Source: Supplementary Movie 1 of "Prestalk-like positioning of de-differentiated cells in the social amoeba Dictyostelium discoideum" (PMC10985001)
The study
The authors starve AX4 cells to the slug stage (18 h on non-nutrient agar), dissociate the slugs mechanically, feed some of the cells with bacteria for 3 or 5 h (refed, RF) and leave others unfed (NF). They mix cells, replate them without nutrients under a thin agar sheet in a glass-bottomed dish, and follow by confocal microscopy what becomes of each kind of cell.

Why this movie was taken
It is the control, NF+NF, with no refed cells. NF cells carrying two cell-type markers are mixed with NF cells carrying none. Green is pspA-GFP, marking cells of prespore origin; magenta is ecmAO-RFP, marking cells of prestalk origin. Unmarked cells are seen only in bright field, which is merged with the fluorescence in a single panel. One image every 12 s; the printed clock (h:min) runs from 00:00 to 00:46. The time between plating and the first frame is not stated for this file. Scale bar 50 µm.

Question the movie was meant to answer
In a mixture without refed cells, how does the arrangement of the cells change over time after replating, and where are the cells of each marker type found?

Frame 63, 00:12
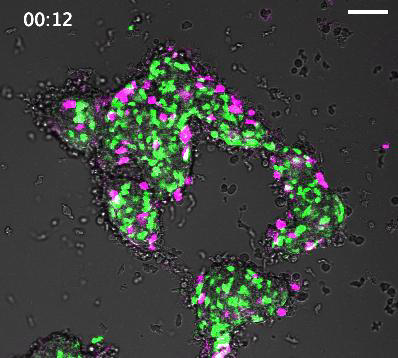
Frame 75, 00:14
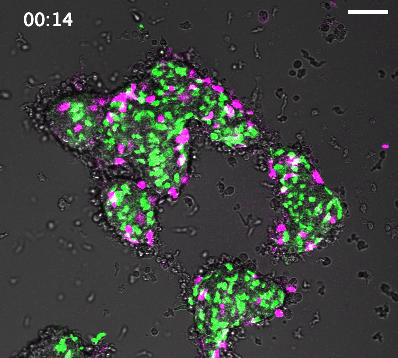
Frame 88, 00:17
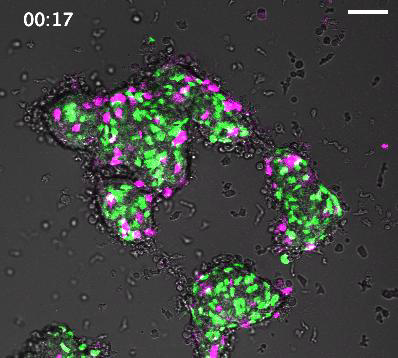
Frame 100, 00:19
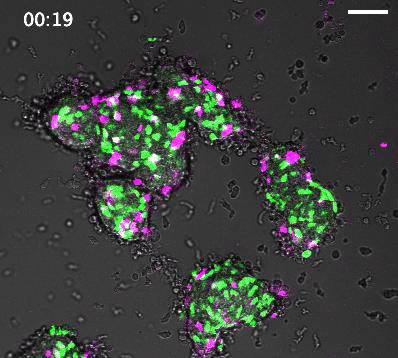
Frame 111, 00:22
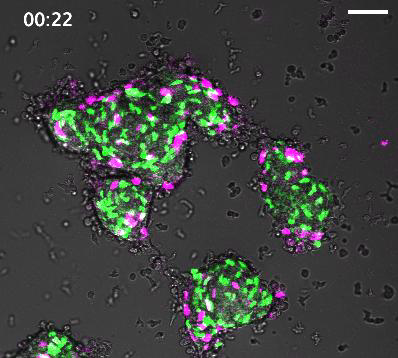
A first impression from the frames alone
Labelled cells withdraw from narrow necks and loose fringes, leaving unmarked or weakly labelled cells, in a mixture with no feeding difference. Seen: the arm starts full of pspA-GFP and ecmAO-RFP cells. Its labelled end draws back stepwise, and a broad granular sheet of amoebae almost free of bright label remains in its place to the end. The lower neck of the lowest mass loses its bright pspA-GFP file between about 00:14 and 00:24 and is left as a similar loose fringe. This repeats at several sites, so it looks like a rule: compact bodies keep labelled cells, while necks and fringes keep unmarked ones. In an NF+NF control both partners should behave alike. Inference: the two strains may differ in cohesion or recovery from dissociation, fringe cells may be weak expressors or damaged cells, or confined thin layers may carry little detectable signal. If it is a strain effect, it matters for how sorting in refed mixtures is read.

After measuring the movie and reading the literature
Clumps shrink from loose, mostly unmarked cells
When dissociated slime-mould slug cells clump together again, the coloured clumps shrink and loose cells with almost no bright cell-type colour remain in one gap and one neck, but a thin outer rim was already nearly colourless in the first frame.

The cause of this pattern could not be tested: nothing in the movies identifies the unmarked strain, viability or height, and the bridge cells were not tracked. What follows is description first, inference after.

Dissociated slug cells reaggregate into compact bodies with looser cells between and around them. At 2 of the 3 places named, bright label disappears. In the bridge, GFP-positive area falls from 0.32 to 0.000 and RFP from 0.10 to 0.010; the lower neck falls from about 0.15 GFP to near zero. The upper-left corner had no label to lose. The green front retreats smoothly, about 130 um in 20 min, while textured cells stay behind it and drift the same way. One bright magenta cell is left in the bridge, so label can be seen there.

The reader's account is incomplete. At frame 1 label already climbs with depth, from 0.004 at the rim and 0.056 at 4-8 px to 0.40 deep inside. The rim is therefore not made by withdrawal. This shows depletion only about one cell deep: at 8-12 px label is 0.12-0.22, no lower than a 15% mixture would give. The bridge did begin richly labelled, so local sorting or withdrawal there is not excluded. Total fringe area fell slightly, but its share of the footprint rose from 0.52 to 0.59, and that fringe was defined by lack of label.

Isolated cells are also dark: at most about 2 of 45 objects per frame here, and 0-0.2 per label among 23-35 in Movie 2. The threshold missed a green cell visible by eye, and the chance of so few under mixing alone is only marginally small (about 0.03-0.06 here). Movie 2 clearly repeats the dark rim; Movie 3 suggests dark distant patches; Movie 4 is mixed, with marked cells in its carpet; Movie 5 has no fluorescence. Weak magenta in the fringes is unexplained.

Inference: many loose cells may be undifferentiated or slow to rejoin, expressing neither marker. Supporting facts are the marked strain's roughly 15% non-fluorescent cells and known non-aggregating cells. A strain difference remains possible.

The paper shows this movie but counts only marked pixels. Its marked-to-marked comparison and no-nutrient mix protect its main claim. The swap control's unmarked halo deserves a constitutive-label check, since dark loose cells also occur without refeeding. That is a small caution; loose, non-joining cells beside aggregates are already known.

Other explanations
1. Strain difference in cohesion or recovery, including plasmid or selection effects (about 30%). Predicts the same pictures, also in Movie 2. Markers can alter adhesion in this species, though those were cytoskeletal fusions. Authors' swap and no-nutrient mixes speak for a feeding effect but do not exclude a smaller strain effect. Untested.
2. Mixing ratio alone (about 15%). If about 13% of cells glow, the chance of 2 or fewer among 45 or 50 objects is about 0.06 or 0.03 (hand arithmetic, chosen after seeing the data, one cell per object assumed); 0 among 23 or 35 in Movie 2 is about 0.04 or 0.01. These are weak tests.
3. Optical thickness, focus or bleaching (about 5%). Single labelled cells outside masses stay visible and deep label persists. No z-stack.
4. Dead cells or debris (about 5%). Bridge texture decorrelates like the core (0.75, 0.42, 0.16, 0.07 against 0.76, 0.43, 0.09, 0.04 at lags 1, 5, 15, 25), but collective drift also decorrelates texture and no known dead cells served as control. Survival is not shown.
5. Known prestalk-outside sorting explains magenta rims, not dark loose cells.

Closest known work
Nearest: PMC4184345 (passages opened). Same: a class of starved cells, up to 15%, that does not join aggregates and is neither prespore nor prestalk. Differs: first starvation, not dissociated and replated slugs; constitutive reporters. Left as new: only the description that, in one NF+NF reaggregation movie, label leaves one bridge and one neck while loose cells remain.
PMC10985001, source (opened): less cohesive cells lie outside, solitary cells remain at the base; unmarked cells not counted.
PMC7081983 (passages opened): loners left behind, strain-dependent; first starvation.
PMC7377449 (passages opened): fluorescent markers change substrate adhesion; no aggregate sorting.
Searches 22, 23, 26, 27, 36, 37, 38 were judged by titles and openings only.

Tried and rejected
Rejected: withdrawal as the source of the outermost rim, since that rim is label-poor at frame 1. Not rejected: active sorting of labelled from dark cells at the bridge, where label was 0.32 at the start.
Rejected as a full account: signal loss in thin layers, because a magenta cell in the bridge and isolated labelled cells remain visible.
Undecided: whether weak magenta is low RFP, autofluorescence or colour noise in a compressed merge; whether fringe cells are alive.
Withdrawn from my first draft: 'mostly live cells'; '3 of 4 movies'; 'up to 13% green' in Movie 4, from a patch that reached a labelled mass; the 'steady core' baseline. 
Failures: a check printed nothing and was rerun as; part of a check failed and was redone; a check's rim values for Movie 2 included frame edges and were replaced by a check.

